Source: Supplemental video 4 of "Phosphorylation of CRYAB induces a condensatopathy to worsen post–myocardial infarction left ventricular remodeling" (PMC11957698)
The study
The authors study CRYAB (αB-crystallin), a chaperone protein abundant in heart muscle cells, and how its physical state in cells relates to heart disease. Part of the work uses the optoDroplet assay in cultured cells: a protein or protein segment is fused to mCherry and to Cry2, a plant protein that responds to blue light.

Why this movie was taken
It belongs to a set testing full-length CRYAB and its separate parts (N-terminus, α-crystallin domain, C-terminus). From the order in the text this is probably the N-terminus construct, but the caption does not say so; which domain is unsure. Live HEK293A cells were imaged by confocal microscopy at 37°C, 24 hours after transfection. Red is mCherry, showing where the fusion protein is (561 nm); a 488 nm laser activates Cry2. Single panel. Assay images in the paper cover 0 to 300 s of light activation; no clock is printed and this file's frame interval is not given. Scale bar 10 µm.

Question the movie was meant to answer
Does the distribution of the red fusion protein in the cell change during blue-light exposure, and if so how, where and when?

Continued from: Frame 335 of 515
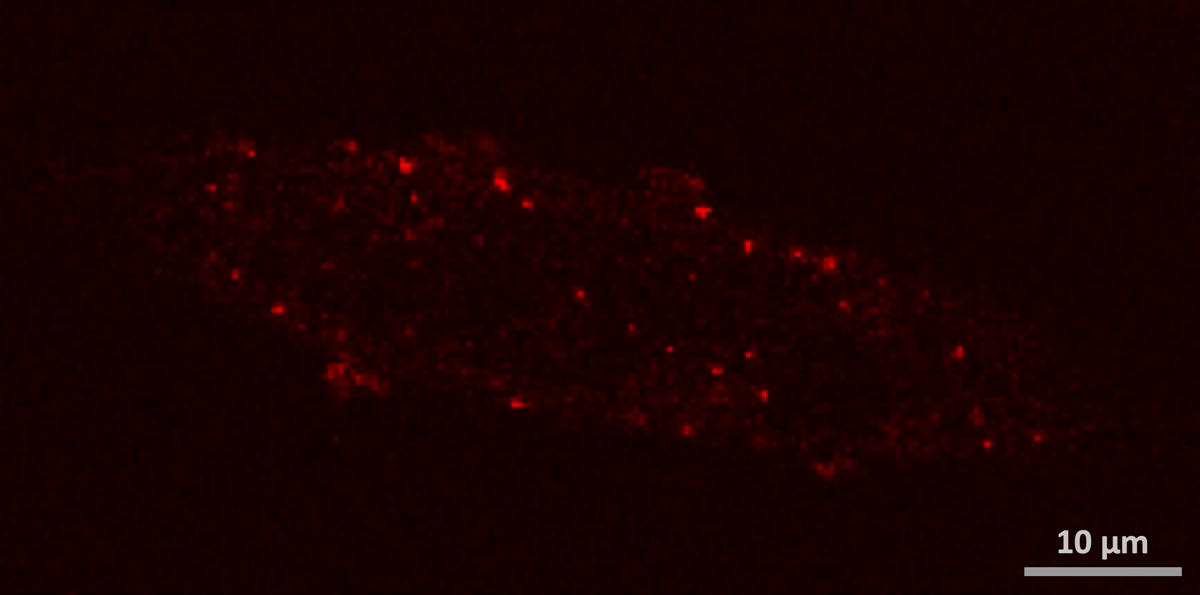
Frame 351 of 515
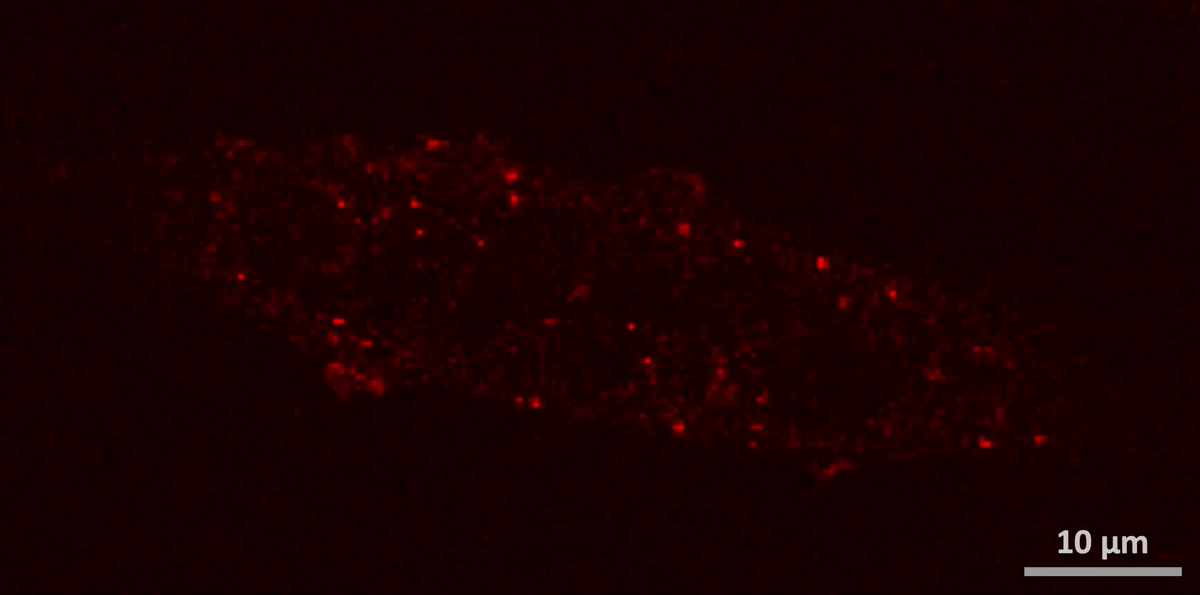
The fusion protein stays in many small clusters that shift and turn over at lasting sites, without coarsening into larger droplets. The central assembly keeps its position but blurs again and looks elongated, so the sharpening I read as possible condensation was not lasting and may have been a focus change. The smaller punctum beside it dims, then becomes compact again. At the right tip, one of the lower two puncta drops out for a scan and returns near its old site, so a missing partner is poor evidence for fusion.

The outermost upper-right punctum holds its place, while one beside the upper bulge shifts inward by about 1.5 µm and dims. Bright clusters at the upper-left and left edges disappear, and the lower margin ends with two close puncta instead of one. This mix of tethered and mobile clusters fits weak Cry2-driven assembly, probably with CRYAB contacts, or binding to moving vesicles. Dispersed fusion remains at about 205 s, if the movie spans 300 s.

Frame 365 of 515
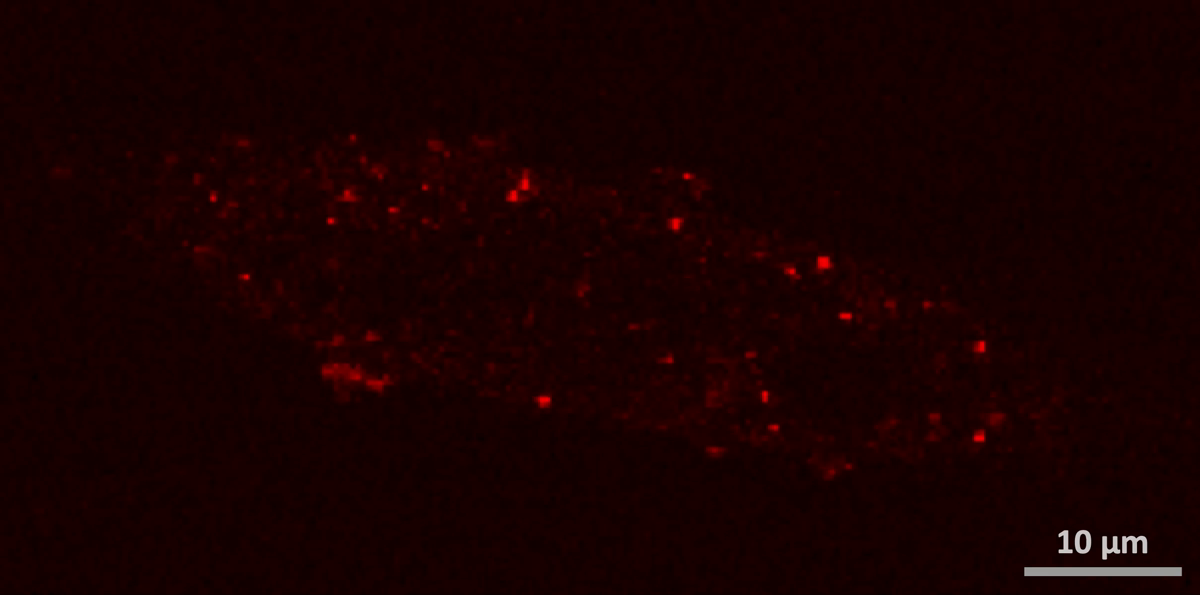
The fusion protein is holding its mCherry in a few persistent clusters, with one more candidate for coalescence but still no general coarsening. On the lower margin, two close puncta give way to a single, broader and brighter one that lasts through both new scans. It carries about as much mCherry as the pair together, as merging predicts, but no contact was caught, and loss of the weaker partner with a focus change would look similar. Against easy fusion, a pair on the upper margin ends up touching yet stays two-lobed, as expected for gel-like clusters or docked vesicles.

The punctum beneath the upper bulge brightens sharply, then shrinks again, so it shows no lasting recruitment. The outermost upper-right punctum, another just inward of it and the one beside the vacuole-like area keep their sites, probably tethered. The central assembly disappears, then returns at the same place, which favours focus change over dissolution and reassembly. Dispersed grain persists, so Cry2-driven clustering, perhaps aided by CRYAB contacts, remains partial.

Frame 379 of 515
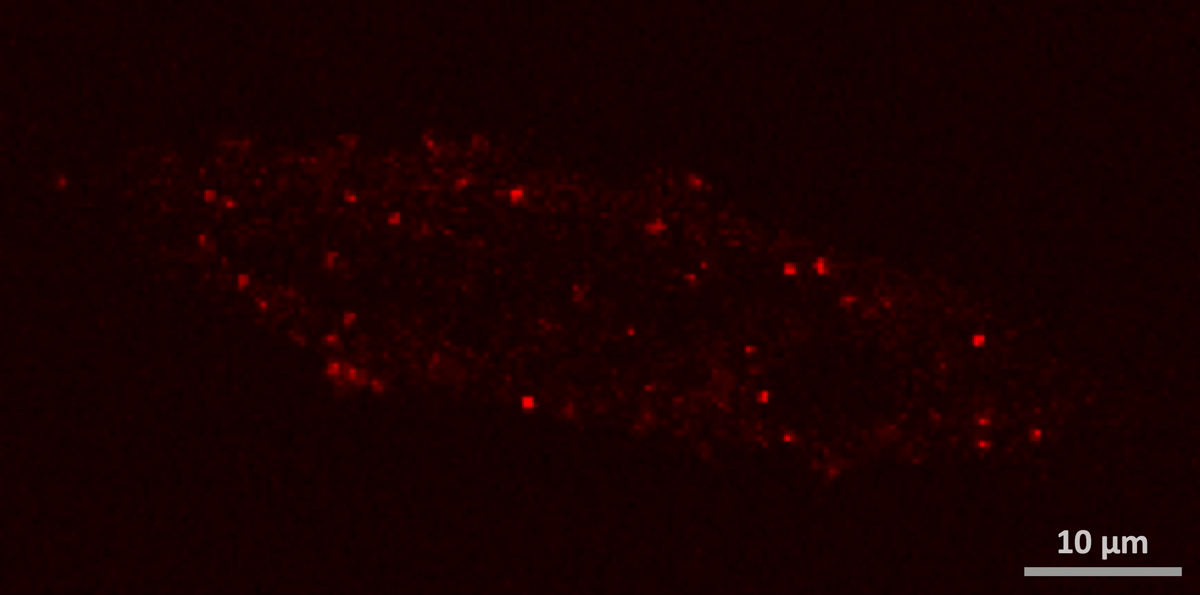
The fusion protein stays in many small clusters that move independently along the cell edge without clearly merging. The two-lobed pair on the upper margin becomes a single punctum: the upper lobe fades first, while the remaining one holds the lower lobe's site without obviously brightening. Loss or defocus of one partner therefore fits better than liquid fusion. The broad lower-margin assembly is compact and shifts by about 1 µm along the edge over two scans, as a vesicle-bound or loosely tethered cluster might.

The outermost upper-right punctum keeps its place, and its inner neighbour brightens to nearly match it, yet they stay about 2 µm apart. The upper punctum near the right tip is now as bright as these and holds its place in both scans, so recruitment continues at some sites. The punctum beneath the bulge shifts inward, then dims. In the fusion-poor centre, the smaller punctum is compact again at the site where it was seen before, adding evidence for a lasting assembly there, in or over the nucleus.

More puncta now line the left edge, and the lower patch looks smaller and more broken up, although its outline has always fluctuated. At about 220 s, if the movie spans 300 s, Cry2-driven clustering, perhaps aided by CRYAB contacts, still shows no general coarsening.

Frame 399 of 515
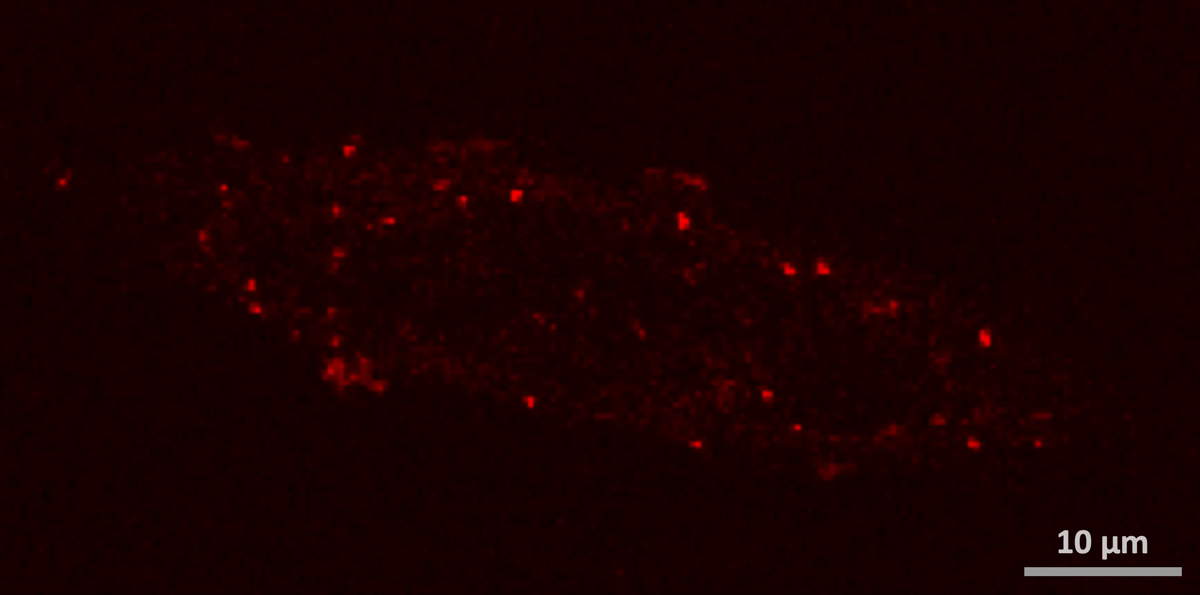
The fusion protein keeps its mCherry in much the same set of small clusters, so their number has reached a rough balance between gains and losses. The brightest ones have nevertheless grown: since puncta first became common, the ten strongest have roughly doubled in mCherry, while the cell's total has stayed level and the dispersed signal has dropped. Recruitment from the dispersed pool, rather than bleaching, explains that shift.

The lower-margin cluster now holds still after its earlier slide along the edge, but shrinks and dims in the latest scan. A neighbour toward the vacuole-like area appears, lasts through all three new scans and dims as well. The outermost upper-right pair stays about 2 µm apart, without exchanging enough material for one to outgrow the other. Beneath the upper bulge, the cluster is missing for two scans before a bright one appears about 1.7 µm away; a mobile cluster re-entering focus is as likely as new assembly. The central assembly remains faint and changes shape.

The lower-left patch is broad again, so its apparent break-up was fluctuation. At about 230 s, if the movie spans 300 s, slow or tethered Cry2-driven clusters, perhaps aided by CRYAB contacts, fit better than readily fusing liquid droplets.

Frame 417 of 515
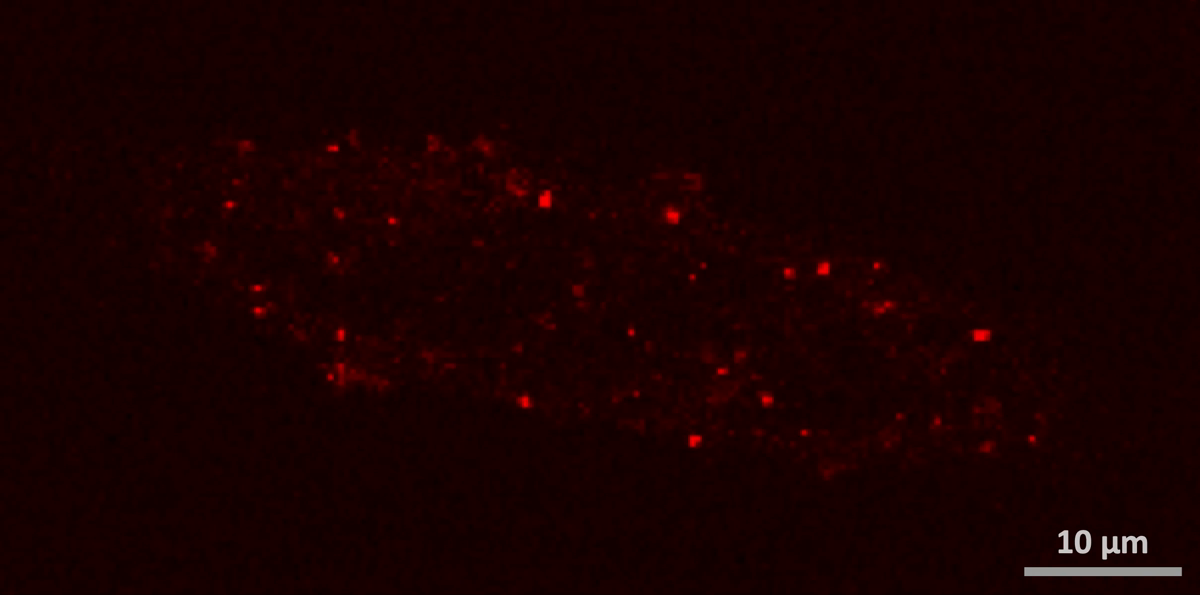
The fusion protein's clusters now show their most direct contact so far, though still no clean merger. On the upper margin, a second bright punctum appears about 2 µm from an existing one. In the next scan a bridge of mCherry links them, and then one compact punctum remains with a diffuse, ring-like haze where the other was. Partial coalescence is possible, but the haze suggests that one partner defocused or dispersed, and vesicle contact would look similar.

Elsewhere the clusters stay tethered. Two on the left edge shift outward by almost 1 µm and return, keeping roughly their spacing, as if attached to the same moving cortex. The outermost upper-right pair stays about 2 µm apart. The lower-margin cluster is bright again in all three new scans, so its earlier dimming was not lasting loss.

Near 240 s, if the movie spans 300 s, Cry2-driven clusters, perhaps aided by CRYAB contacts, persist without general coarsening.

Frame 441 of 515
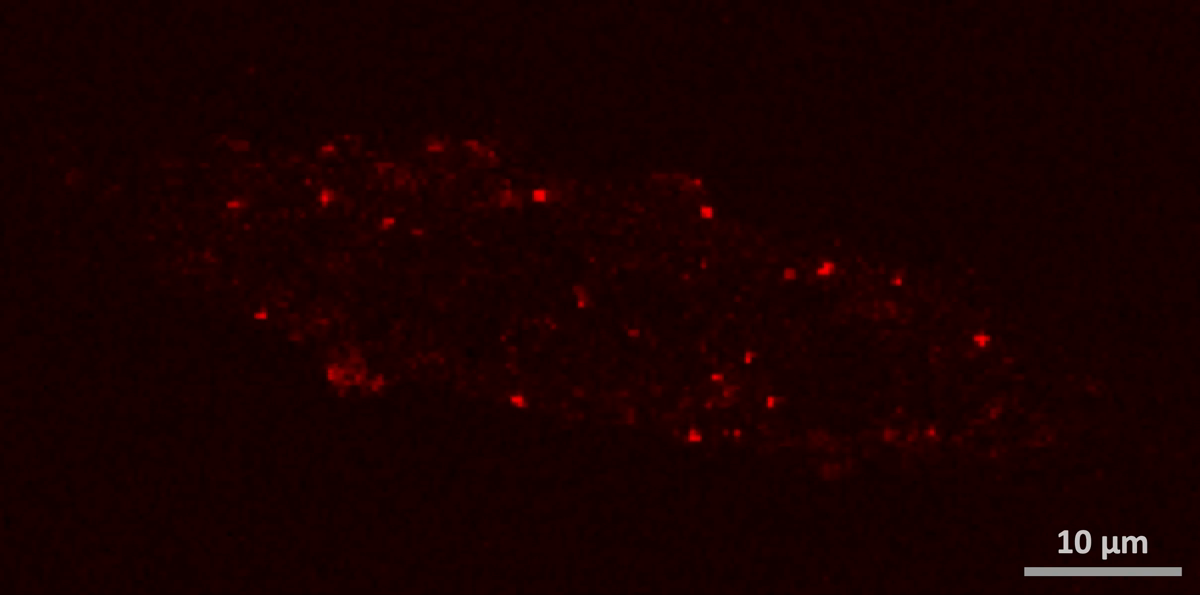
The fusion protein keeps its mCherry in roughly the same set of clusters, and last interval's contact has not produced a clearly larger one. On the upper margin the surviving punctum briefly looks two-lobed, then compact but no bigger, while the ring-like haze beside it fades to a faint smear. Loss or defocus of the partner therefore fits better than completed coalescence.

The cluster beneath the upper bulge moves the same way through all three new scans, about 2 µm along the cell edge toward the right tip, and stays compact. Carriage on a vesicle or with moving cortex is likelier than random drift, though three steps cannot settle it. The upper-right pair stays about 2 µm apart, and the punctum beside the vacuole-like area and the lower-margin clusters barely move.

A punctum above the lower-left patch vanishes as the patch becomes more compact; absorption or defocus could explain this. Near 255 s, if the movie spans 300 s, Cry2-driven clustering, perhaps aided by CRYAB contacts, remains partial without coarsening.

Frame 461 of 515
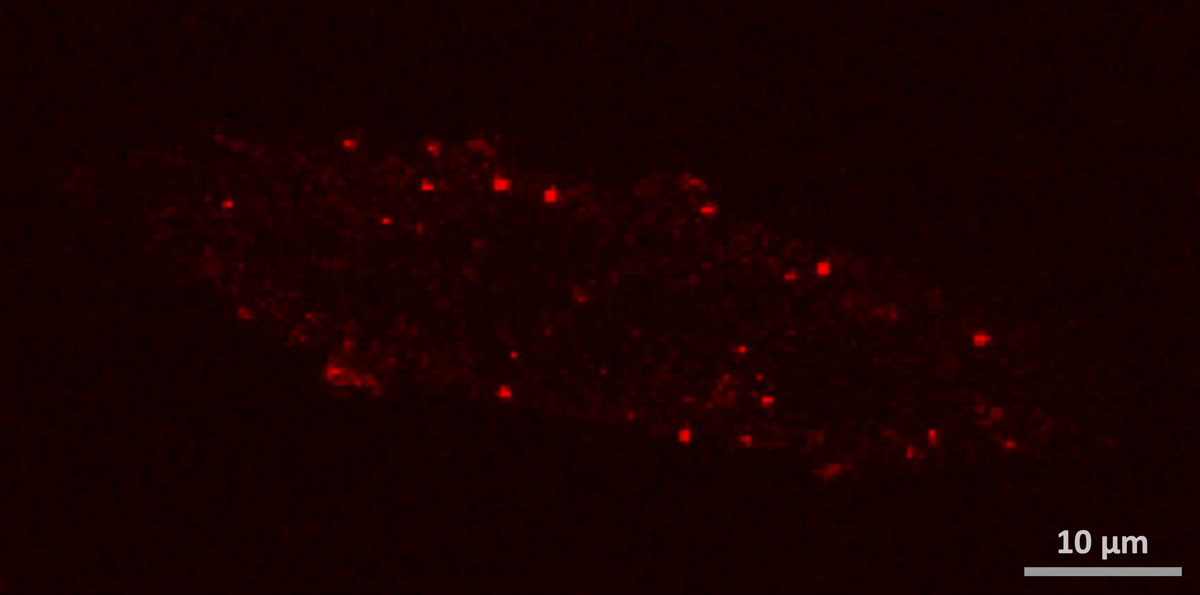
The fusion protein's clusters still meet without merging. On the upper margin, the ring-like haze left after the earlier contact sharpens briefly and fades, and then a bright, compact punctum appears within about 1 µm of it. The former neighbour shifts about 1 µm away, leaving the two roughly 3 µm apart. The partner returning to focus would explain this best, weakening the case for even partial coalescence, although a cluster seen nearby on the margin one scan earlier could have moved in.

The cluster beneath the upper bulge now stays put and dims, so its earlier run was short-lived, as expected for intermittent transport or cortical movement. The left lower-margin cluster instead creeps about 1 µm inward and along the edge. The upper-right pair and the right-tip punctum hold their sites, while one near the vacuole-like area blurs into haze and the central assembly fades. Near 270 s, if the movie spans 300 s, Cry2-driven clustering, perhaps aided by CRYAB contacts, still shows turnover without coarsening.

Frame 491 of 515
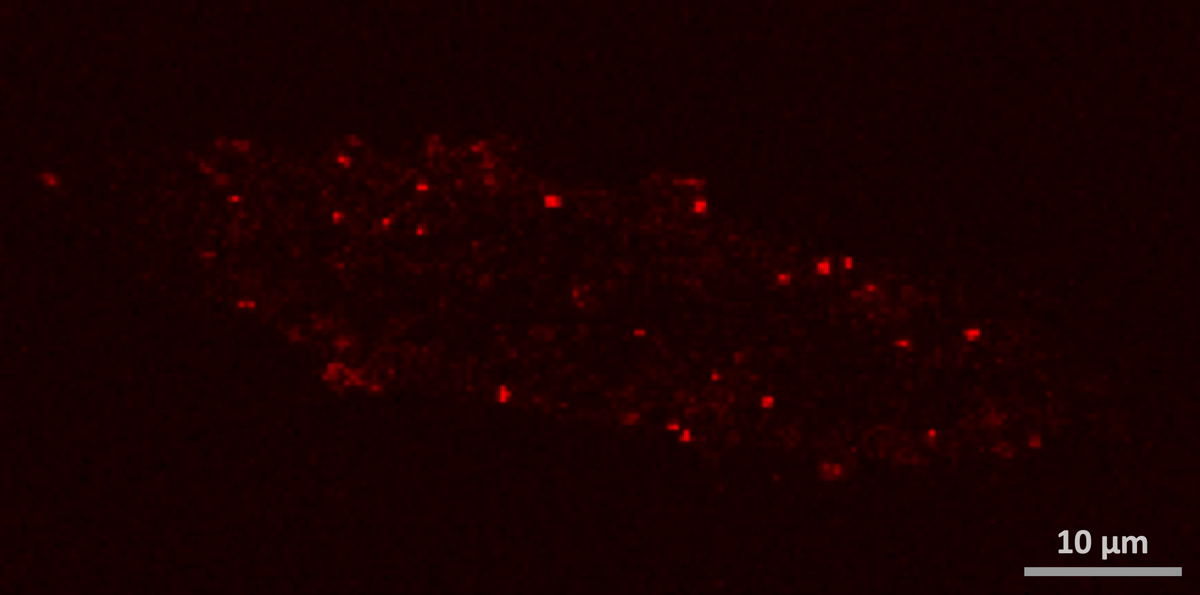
The fusion protein keeps its mCherry in the same dispersed set of clusters, and focus now explains some of the apparent turnover better than assembly and disassembly. The returned partner on the upper margin fades to haze, becomes compact, blurs again and is then lost, while its neighbour stays bright. Movement of one cluster in depth fits this best and makes the earlier coalescence still less likely.

In the fusion-poor centre, the small punctum seen at the same site in earlier scans is compact again over the last three scans, while the older central assembly stays diffuse and changes shape. Both central sites are therefore lasting. The anchored clusters beneath the upper bulge, beside the vacuole-like area and on the lower margin barely move. A lower-margin cluster gains an almost touching partner, and the outermost upper-right one has a distinct neighbour about 1.5 µm away in the latest scan.

Beyond the visible left tip, the punctum seen on and off there since about the time clusters became common is visible again, probably within a thin, dim protrusion. It lies about 1 µm further out than at first, within the range it has covered before, so it is more likely loosely held and moving in and out of focus than travelling. Near 285 s, if the movie spans 300 s, clustering remains partial, without coarsening.

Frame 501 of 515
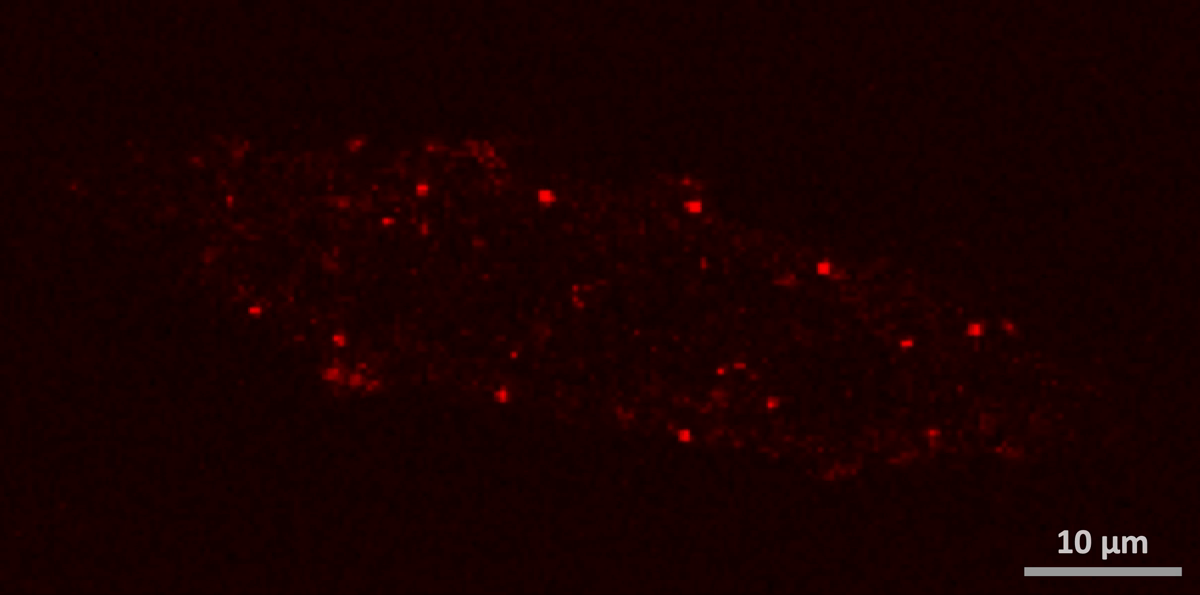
The fusion protein keeps its brightest clusters in the single new scan of this interval, while somewhat fewer small ones are visible; the drop lies within the usual scan-to-scan variation, so it need not mean disassembly. On the lower margin, the almost touching pair becomes one punctum at the brighter partner's site, with little obvious gain in mCherry; the outermost upper-right cluster likewise loses its newer neighbour without enlarging. Defocus or dispersal of the weaker partners fits both better than coalescence, though merging of so little material could go unnoticed. The long-standing inner partner of that upper-right cluster also fades to haze while the outer one stays bright, which could be defocus or loss of material.

The small central punctum has faded almost to the grain, while the older central assembly persists as an irregular haze. Some upper-left puncta also disappear, but a compact one replaces haze above the lower-left patch. Beyond the left tip only a faint point remains, about 1.5 µm closer to the cell, so that cluster is still wandering around the same site.

Near 290 s, if the movie spans 300 s, Cry2-driven clustering, perhaps aided by CRYAB contacts, remains partial, with its main clusters probably tethered.

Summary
The fusion couples a CRYAB segment, probably the N-terminus, to mCherry and Cry2. Blue light makes Cry2 self-associate, and weak CRYAB contacts could then help the oligomers grow into visible assemblies. Times assume the movie spans 300 s.

At first the fusion was dispersed through the cytoplasm, at about half that level in the central zone, with a few pre-existing patches on the margin. It stayed so until about 90-95 s (frame 160), when small puncta emerged; one beside the vacuole-like area then stayed in every scan. The number of bright clusters rose until about 170 s (frame 291), then levelled off at roughly 20-30 per scan. Two small assemblies kept recurring in or over the fusion-poor centre. Contacts gave no confirmed mergers; the best candidate is a lower-margin pair replaced by one cluster of about their combined mCherry (frames 350-357).

My repeated "no coarsening" needs qualifying. Cluster number did not fall, but the ten brightest gained a little over twofold in mCherry between about frames 180 and 410 and widened from about 0.5 to 0.65 µm, then changed little. After a drop at the first new scan, the cell's total mCherry stayed level while the dispersed signal fell by about a quarter. Recruitment explains this better than bleaching.

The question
Yes, the distribution changes: the fusion goes from dispersed to partly gathered in puncta about 0.5-0.7 µm wide, close to the resolution limit, almost all in the cytoplasm. Frames 1 and 239 show the change; 335, 399 and 501 show that it lasts, while dispersed signal remains. Onset in seconds is uncertain because the frame interval is not given.

The movie answers the question only partly. It has no dark period or marked light onset. A companion movie of the set stays diffuse throughout and is probably the Cry2 control; the others opened form puncta. If so, the CRYAB segment matters, but the files do not name their constructs and expression may differ. In another study mCherry-Cry2 alone also stayed diffuse (PMC13604679). This is one dim cell in one focal plane; it does not establish liquid behaviour, and vesicle capture remains possible.

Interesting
1. Clusters appeared late, although Cry2 normally oligomerises within seconds. If the companion movies also span 300 s, puncta begin near 50 and 70 s in two of them, while two others show puncta from the first frame that soon brighten. The delay is therefore unlikely to be a shared late light onset; slow nucleation near a threshold set by construct and expression could explain it. Confidence is moderate for a delay, low for its cause. Vary expression and light dose with a timed light onset.

2. Some clusters keep their sites: one beside the vacuole-like area from about frame 161 to 501, and the outermost upper-right one, within about 1 µm, from 272 to 501. Cortical tethering or membrane association could hold them. Confidence is high for persistence. A general peripheral bias is not supported, because nearly half of the cytoplasm itself lies within 2 µm of the edge. Image z-stacks with actin, endosome and lysosome markers, and disrupt actin or microtubules.

3. Clusters grow while mergers stay unconfirmed. One beyond the left tip and one on the upper margin repeatedly blur and return near the same place, so focus accounts for part of the turnover. Growth probably comes from the dispersed pool, with gel-like material or tethering keeping clusters apart. Confidence is moderate for growth, low for material state. Test with photobleaching recovery, faster volumetric imaging, and reversal in the dark.

